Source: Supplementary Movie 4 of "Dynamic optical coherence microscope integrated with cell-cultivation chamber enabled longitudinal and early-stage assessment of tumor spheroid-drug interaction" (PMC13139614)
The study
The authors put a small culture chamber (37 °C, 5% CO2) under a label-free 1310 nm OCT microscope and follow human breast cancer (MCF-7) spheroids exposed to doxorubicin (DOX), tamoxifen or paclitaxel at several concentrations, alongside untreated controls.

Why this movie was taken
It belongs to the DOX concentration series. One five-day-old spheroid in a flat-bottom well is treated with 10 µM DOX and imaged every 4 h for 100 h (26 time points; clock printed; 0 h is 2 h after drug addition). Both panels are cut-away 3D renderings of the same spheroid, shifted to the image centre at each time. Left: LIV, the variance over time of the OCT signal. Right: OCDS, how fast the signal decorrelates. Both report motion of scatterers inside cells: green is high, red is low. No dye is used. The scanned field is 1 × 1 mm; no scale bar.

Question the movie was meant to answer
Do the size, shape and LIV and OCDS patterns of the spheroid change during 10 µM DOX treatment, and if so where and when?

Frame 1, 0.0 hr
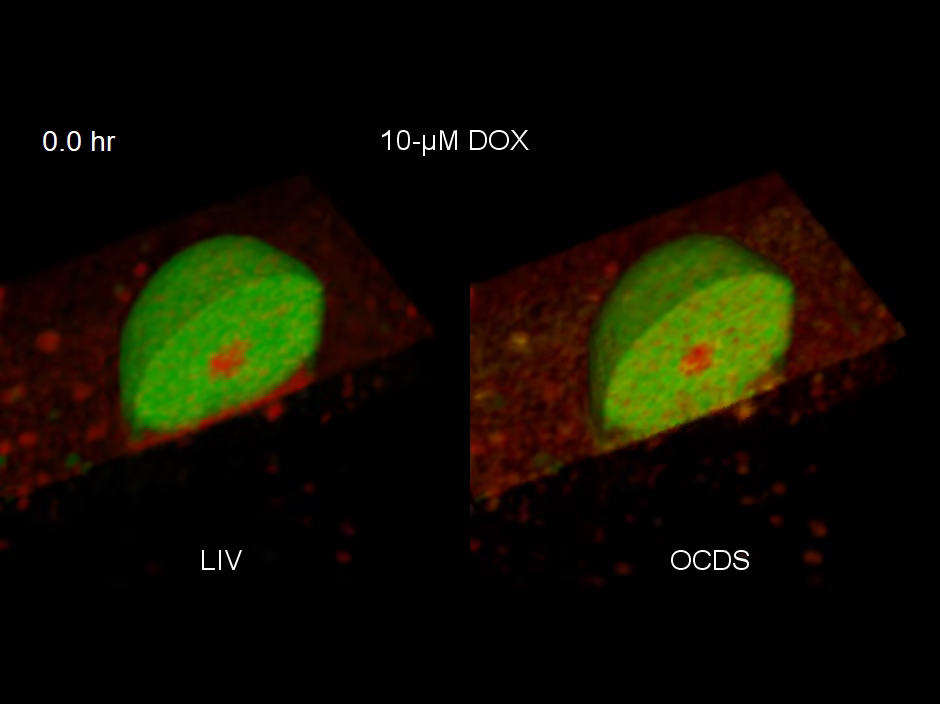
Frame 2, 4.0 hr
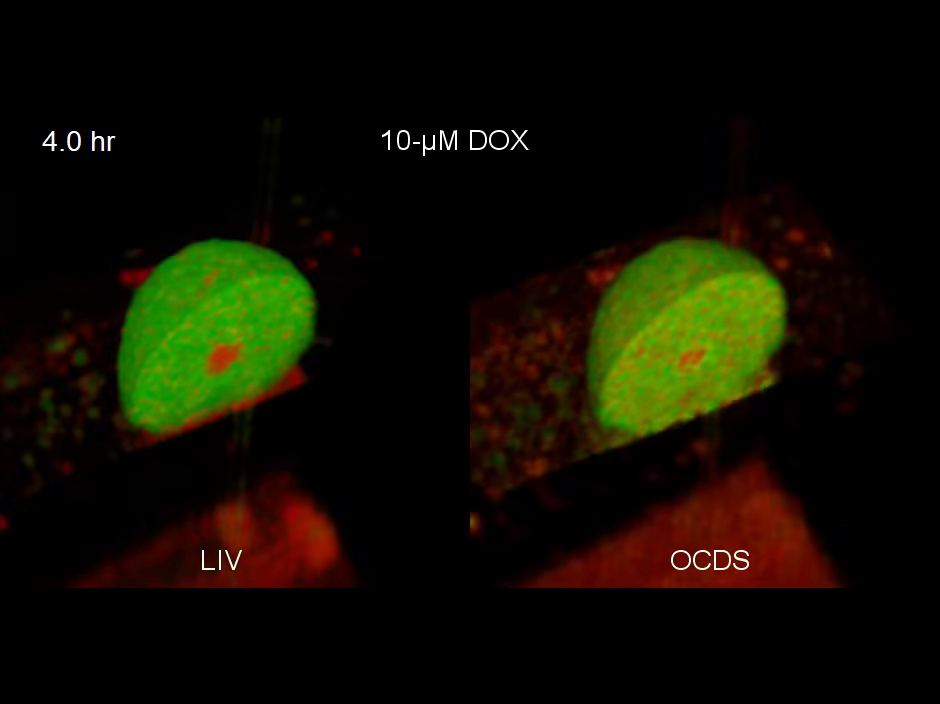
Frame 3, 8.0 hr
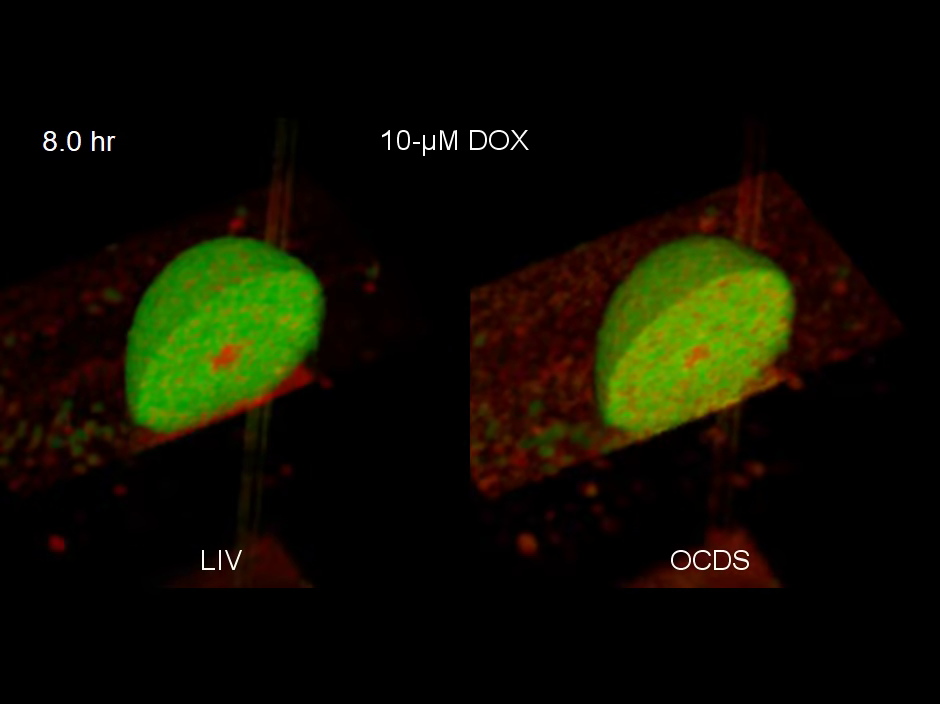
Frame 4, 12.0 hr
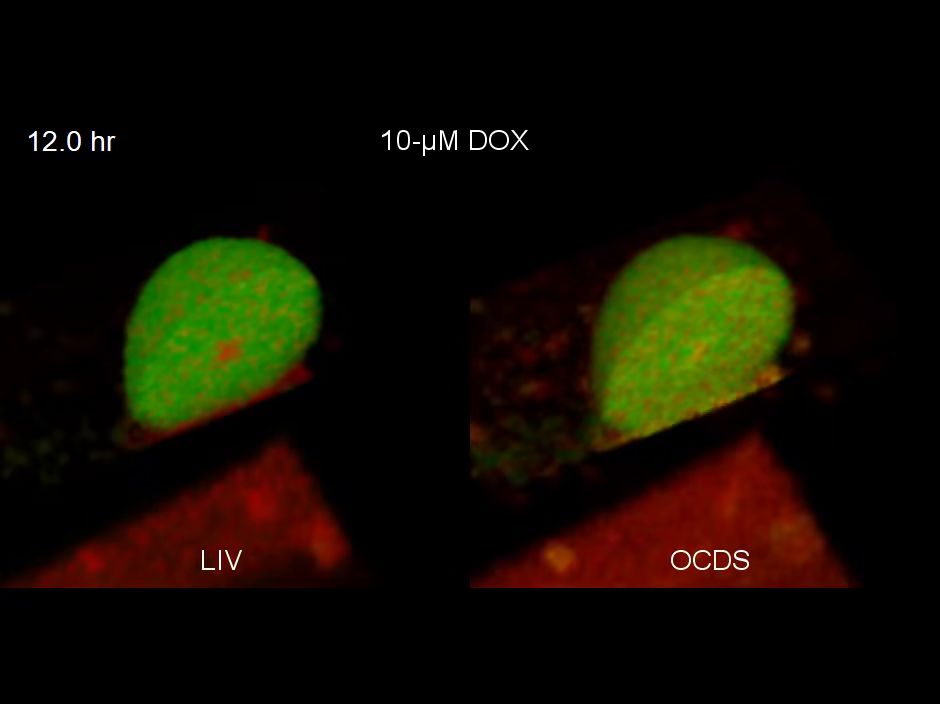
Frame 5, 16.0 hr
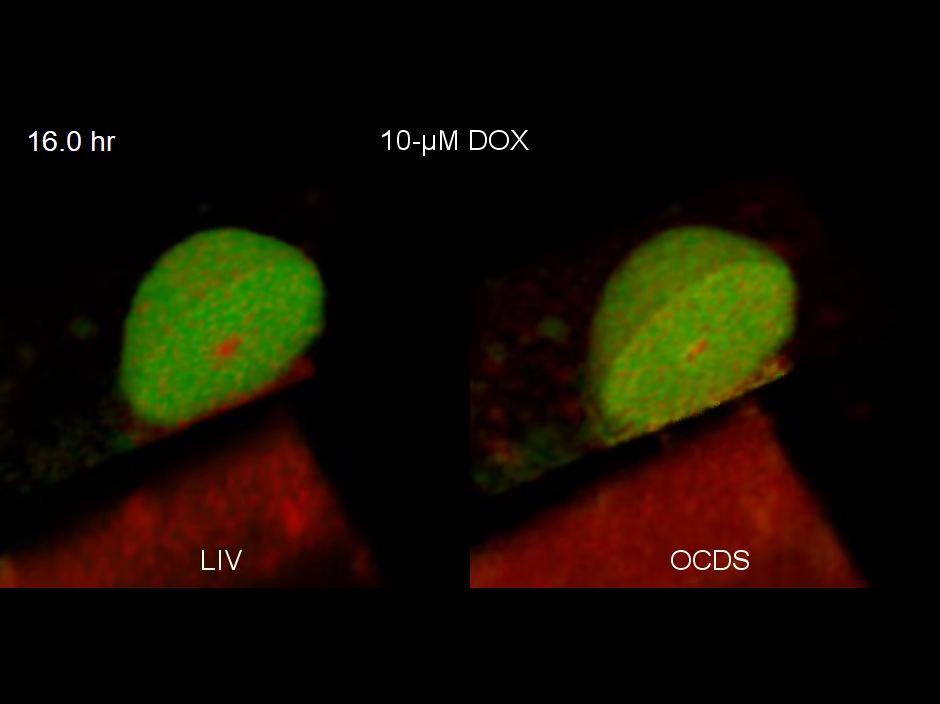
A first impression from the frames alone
The late slow core differs in kind from the original core: the first was low in both LIV and OCDS, the late one is strongly low only in OCDS. Seen: at 0 h the small core is compact and low in both measures. From about 68 h the much larger central zone is clearly low in OCDS, while the same tissue in LIV is only intermediate with scattered low specks and has no matching solid core. Inference: cells deep in the drug-treated spheroid may enter a state in which scatterers still fluctuate appreciably but slowly (swollen or lytic cells, slow oncosis in caspase-3-deficient MCF-7, or senescent cells with enlarged organelles). The original core is more like compact, inert tissue. The earlier notes mention the mismatch between the measures, but not that it separates two kinds of core within one spheroid. If real, the LIV/OCDS pair could distinguish starvation necrosis from drug-induced failure.

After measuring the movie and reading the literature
Late slow-looking core is not drug-specific
In one doxorubicin-treated tumour spheroid the late core is low in the "speed" image but not in the "amount of motion" image, unlike the core at the start; an untreated spheroid shows an even stronger mismatch, and earlier papers by the same group already describe it, so it does not mark a drug-specific kind of core.

No test of the mechanism can be run on these movies: the Movie 4 core has no faster sampling, no death stain and no calibrated values. What can be tested is whether the two cores differ and whether the difference belongs to the drug.

They differ. At 0 h the small core of the treated spheroid is low in both measures (83% of OCDS-low pixels also LIV-low); at 84-100 h the large core is low in OCDS with only about 15% LIV-low, LIV hue 58-66 against 73-81 in the rim. Size, threshold, smoothing, alignment and brightness do not explain it, and flat slices agree. A fixed small central disc does not show it (44 against 42-57). The double-low first core is present in 3 of 6 spheroids and in Movie 4 at 0 h only; by 4 h its OCDS part had shrunk more than its LIV part.

It does not belong to the drug. Of two untreated movies, Movie 9 shows a stronger mismatch (LIV in the core above its ring, none of it LIV-low) and Movie 1 a partial one, with 31-71% of the late core low in both. One such untreated movie is enough to remove drug specificity, but it also shows that spheroids vary. Nor does low OCDS mean slow: the Movie 9 core is swift in Fig. S9, and PMC10505213 shows by faster sampling that untreated low-OCDS cores are fast, because motion that decorrelates before the first 204.8 ms delay leaves a flat slope. Whether the Movie 4 core is fast or slow is untested.

The likeliest cause, inferred, is death of different ages, as PMC10505213 argues. One movie supports it well: in tamoxifen Movie 15 the core is OCDS-low with green LIV at 60-74 h and low in both at the end. Against it, Movie 4 stays intermediate for 32 h, the fall in doxorubicin Movie 14 involves the whole swelling spheroid, and early cores in Movies 4 and 14 were LIV-low with normal OCDS. I give it 0.5; a drug-specific slow state 0.15.

The nearest paper, PMC10858208, already reports granular LIV with a low-OCDS domain in MCF-7 at 10 uM doxorubicin, and a low-OCDS core not seen in LIV at 1 uM. The source shows the mismatch for doxorubicin without discussing it, and its Fig. S11 replots earlier 10 uM spheroids whose OCDS falls while mean LIV does not. New is only the sequence of two cores in a single spheroid, n = 1. Sampling at 12.8 ms and a death stain at 72 and 100 h would decide. The finding is real, but known.

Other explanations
1) Drug-specific slow state (oncosis, senescence; the first reader's idea). For: Movie 4 core stays intermediate in LIV for 32 h, and its series control (Movie 1) has a lower-LIV late core (42-53); in the previous study 10 uM DOX spheroids keep mean LIV near 10-11 at 72 and 144 h while OCDS_l falls (Fig. S11). Against: untreated Movie 9; low OCDS_l is not necessarily slow; same-dose Movie 14 ends low in both. No speed, death or senescence test exists for this core, so it cannot be excluded: 0.15. 2) Different limits of the two measures (OCDS_l slope over 204.8-1228.8 ms, LIV granular and saturating): for, sharper OCDS_l borders reported earlier; against, cannot alone give LIV above ring in Movie 9. As main cause 0.25. 3) Mixed death modes (DOX apoptosis at the centre plus starvation necrosis; the source suggests apoptosis): untested, 0.07. 4) SNR or rendering artefact: brightness unchanged and en face slices agree: 0.03.

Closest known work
Nearest: PMC10858208 (opened): MCF-7, same drug and dose; at 10 uM DOX LIV is granular while OCDS_l shows a low domain ringed by high, matching live/dead stain better than LIV; at 1 uM day 3 a circular low-OCDS_l core "not observed in LIV", called necrotic. PMC10505213 (opened): low-OCDS_l cores with low LIV (MCF-7) or high LIV (HT-29), explained by time since death began, fast dynamics shown directly. Both differ in using different spheroids per time point. PMC13139614: source (opened). Left as new: only the sequence within one spheroid, double-low core first, OCDS-only core later (n = 1 movie).

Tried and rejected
Core size, smoothing and threshold: do not remove the contrast. Misregistration: about 1 px. Brightness loss: none. Fixed small central disc: shows almost no LIV difference, reported as a result against. First ellipse for Movie 9 was placed too low; re-centred in a check with the same result. Ellipses are hand-placed; late frames of Movies 14 and 15 have few or no ring pixels left. My first version counted Movie 1 as a repeat and Movie 14 as core convergence; both are narrowed. No open copy of the swiftness paper was found. Not possible here: voxel LIV/OCDS values, faster sampling, death stains.

